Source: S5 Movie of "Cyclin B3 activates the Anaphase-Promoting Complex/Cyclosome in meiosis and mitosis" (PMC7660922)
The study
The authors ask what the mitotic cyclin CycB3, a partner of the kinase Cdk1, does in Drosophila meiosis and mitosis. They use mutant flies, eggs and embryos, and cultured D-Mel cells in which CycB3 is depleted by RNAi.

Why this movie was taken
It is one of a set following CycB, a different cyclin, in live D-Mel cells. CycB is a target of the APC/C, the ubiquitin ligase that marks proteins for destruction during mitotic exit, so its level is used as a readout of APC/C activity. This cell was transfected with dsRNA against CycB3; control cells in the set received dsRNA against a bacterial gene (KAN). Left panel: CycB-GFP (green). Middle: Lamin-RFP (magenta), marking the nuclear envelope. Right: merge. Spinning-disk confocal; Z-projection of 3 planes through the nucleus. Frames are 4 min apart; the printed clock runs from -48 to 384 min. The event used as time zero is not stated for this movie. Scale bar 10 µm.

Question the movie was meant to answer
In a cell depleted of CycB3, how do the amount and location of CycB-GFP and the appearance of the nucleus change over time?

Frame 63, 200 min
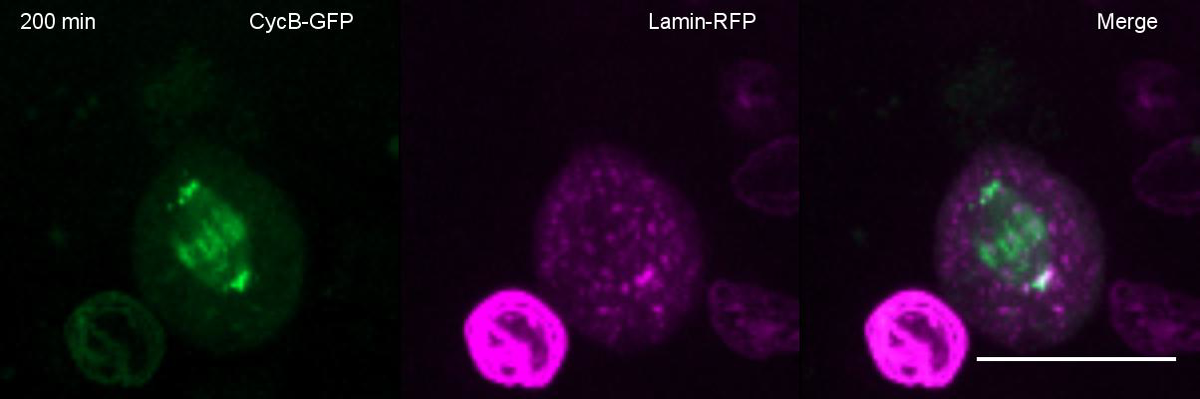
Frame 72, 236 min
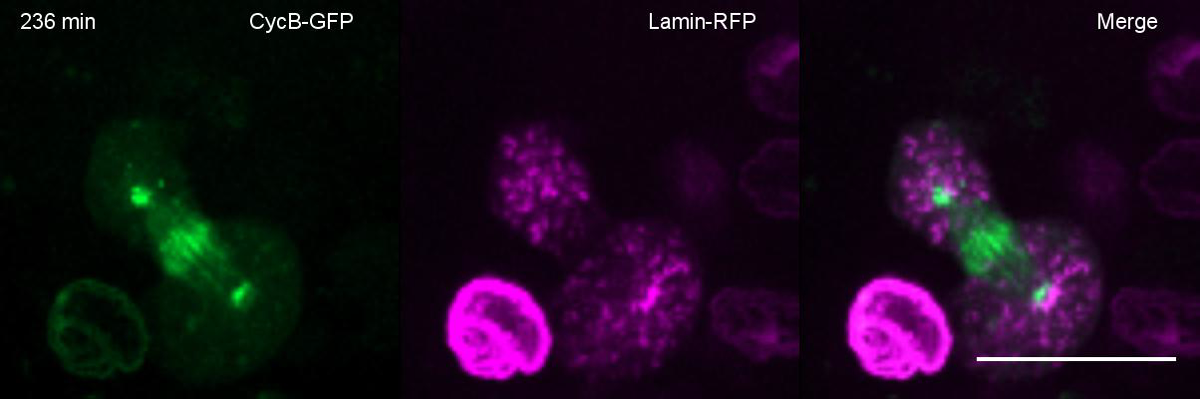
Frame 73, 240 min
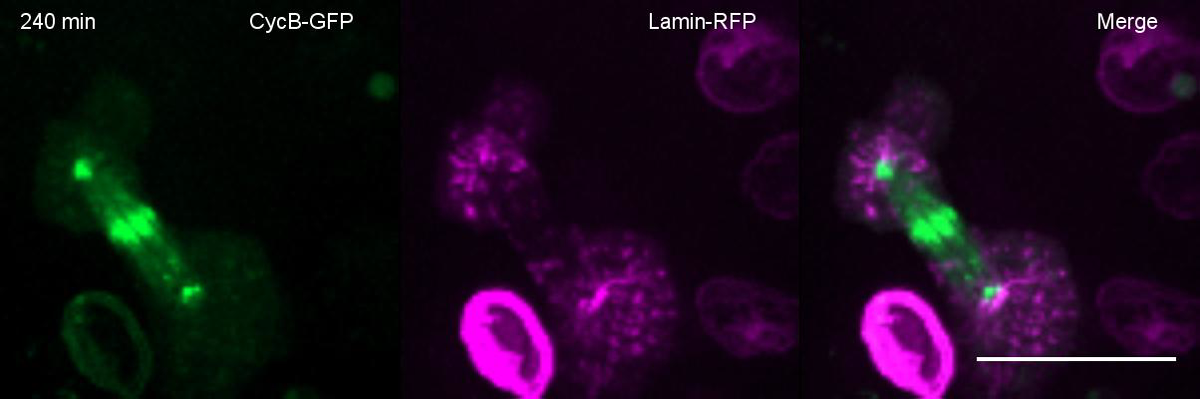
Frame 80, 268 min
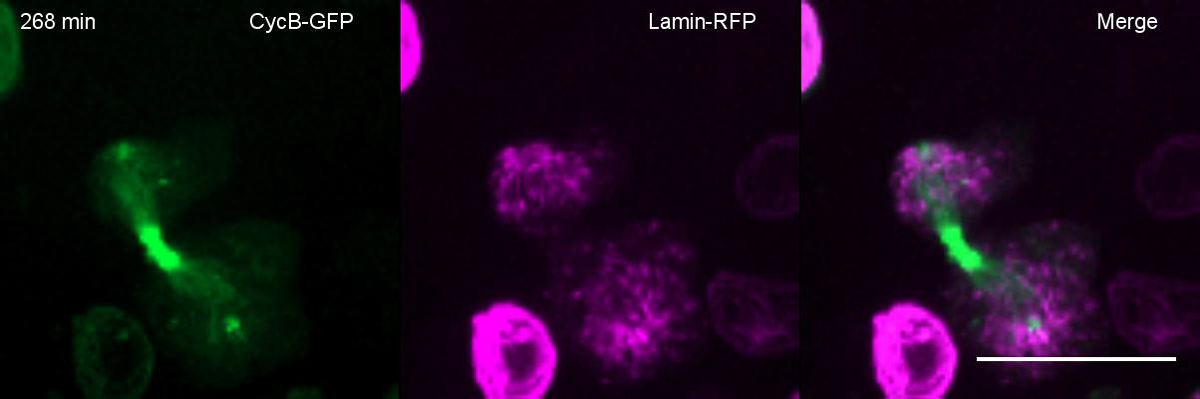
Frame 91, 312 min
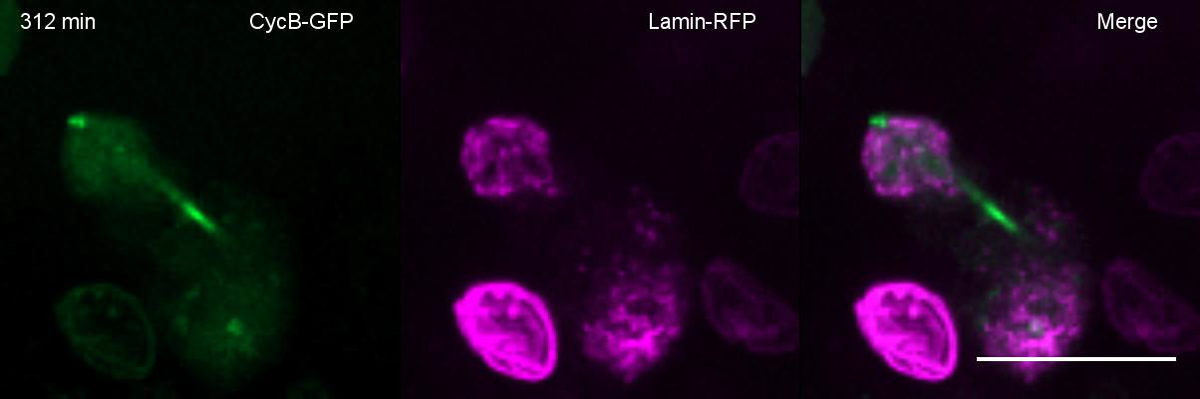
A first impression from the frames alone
Furrowing and spindle elongation come before CycB destruction, so the order of exit is inverted. Seen: the cell forms a waist from about 224 min and its poles move from about 6 to 10.5 µm apart by 248 min. CycB stays on the poles, the mid-spindle and in the cytoplasm, and falls broadly only after about 312 min. The control cell described in the notes loses spindle CycB before it furrows. The faint half-spindle fibres lengthen between the poles and a single central CycB mass, and no two CycB sets move toward the poles. Known: high Cdk1 activity normally restrains furrowing and anaphase B. Inference: either Cdk1 activity or its substrate phosphorylation fell with CycB still present (for example by inhibitory phosphorylation or phosphatase activation), or the cortex and motors stretched an arrested spindle without chromosome separation.

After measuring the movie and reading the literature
Cell pinches in two before destroying cyclin B
In the one filmed fly cell that lacked cyclin B3 and never visibly separated its chromosomes, the spindle stretched and the cell pinched in two while cyclin B was still near its earlier level, and most of the loss came about two hours later; the one control cell cleared cyclin B from its spindle before furrowing and lost most of the rest within minutes.

Untested first: no movie here carries a Cdk1 or phosphatase sensor, myosin, or CycB together with chromatin, and only one no-anaphase cell carries CycB-GFP. The order is therefore seen in 1 of 1 cell and its cause is unknown.

In that cell the observation holds. The poles sit 5.6-6.0 µm apart at 204-220 min and 10.5 µm apart by 248. The waist narrows from 7.4 µm at 220 min to 4.0 at 236 and 2.3 at 248. Whole-cell CycB-GFP does not fall meanwhile: about 1.2 M units before furrowing and 1.5 M at 240-252. It reaches half of that peak near 336 min and 53% of the pre-furrow level at 352. Saturation makes this conservative and a neighbour is steady, against bleaching, although an early dip shared with lamin shows that depth matters. CycB stays on both poles and in one central mass that doubles and stretches; no two sets move apart.

'Inverted' must be narrowed. The control and a CycB3-depleted cell with anaphase both lose spindle CycB about 4 min before furrowing, yet still hold 66-77% of total CycB at the furrow and pass half within 4-8 min. The no-anaphase cell differs in keeping structure-bound CycB and in a lag of about two hours.

The H2A movie, another no-anaphase cell, repeats the shape change: it elongates from about 144 min with the main chromatin mass looking central, partly relaxes, elongates again and cuts. It has no CycB marker.

Lamin clumping appears near 160 min, dips by 208, and becomes strong at 224 with the waist, before CycB falls. This suggests, but does not show, that Cdk1-substrate phosphorylation dropped with CycB present. Against it, lamin stays largely diffuse during elongation in the H2A cell, which fits stretching of an arrested spindle, helped by loss of CycB3's reported restraint on furrowing. The central CycB mass may include midzone microtubules, a known CycB site in S2 cells, and a nucleus later forms in the upper daughter, so hidden chromatin separation is not excluded.

The paper already reports the main point and shows this cell at 240 min in Fig 2D; Fig 2 and S2 Fig were both viewed. It does not give pole separation, lag or lamin timing. Cytokinesis with undegraded cyclin B is also known in fission yeast lacking Cdc20. What is left is kinetics from one cell.

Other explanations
(1) Cortical or motor stretching of an arrested spindle with Cdk1 still high (about 25%). For: the S2 cell elongates to aspect ratio 2.1 at 168 min, partly relaxes to 1.76 at 204, elongates to 2.4 at 234 and then cuts, with lamin still diffuse. Against: in S5 lamin aggregates with the furrow.
(2) A chromatin split that the CycB signal hides, the central mass being mostly midzone microtubules (about 15%; some midzone component is likely in any case). For: the mass becomes a thin tapered bridge filament; a lamin-bounded nucleus forms in the upper daughter by 324 min, and a similar profile near the lower one by about 352 min, which may be a neighbour (supplied frames). Against: no paired CycB sets moving apart; the authors score the cell as no-anaphase. Untestable without a chromatin marker.
(3) Focus, saturation or bleaching (about 5%): saturation works against it and the neighbour is flat, but the early dip shows depth effects are real.

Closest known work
PMC7660922 (source, opened): same cell, cytokinesis without anaphase with CycB kept on poles and chromosomes; what it leaves is only the kinetics.
PMC9340479 (opened by passages; nearest other paper): fission yeast with Slp1/Cdc20 silenced septate over unsegregated chromosomes without Cdc13 (cyclin B) degradation, septation preceding substrate dephosphorylation. Same order; differs in organism, septum, and loss of Cdc20.
PMC6706241 (opened by passages): Drosophila S2 cells; CycB persists longest on centrosomes and can sit on midzone microtubules. Non-degradable CycB or CycB3 impairs spindle elongation, opposite to the elongation here with CycB present.
PMC10577266 (opened by passages): CDC20 knockout; passages read give general background on slippage.
Abstract only: PMC2991249 (C. elegans CYB-3 loss blocks anaphase), PMC3315497 (CDK1AF-expressing HeLa cells divide), PMC1803016 (non-proteolytic MPF inactivation at exit in Xenopus extract).
Left as new: timing numbers from one cell.

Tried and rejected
Automatic pole tracking after 240 min jumped to other spots, replaced by eye-seeded refinement. First whole-cell masks took in neighbours, replaced. First S2 shape pass failed early and read no H2A, redone. The S2 H2A central-third fraction falls to 0.26 at 162 min and 0.14 at 234 min; it is referenced to the centre of a lopsided cell, so it neither proves nor excludes separation, and the 'mass stays central' statement rests on images. Bleaching and repeated frames rejected as causes. 'Inversion' of total CycB rejected: anaphase cells also furrow with 66-77% left. An earlier statement that CycB reached half its pre-furrow value by 340-352 min was too strong: it is 53% at 352. The early CycB dip was not interpreted because lamin dips too.

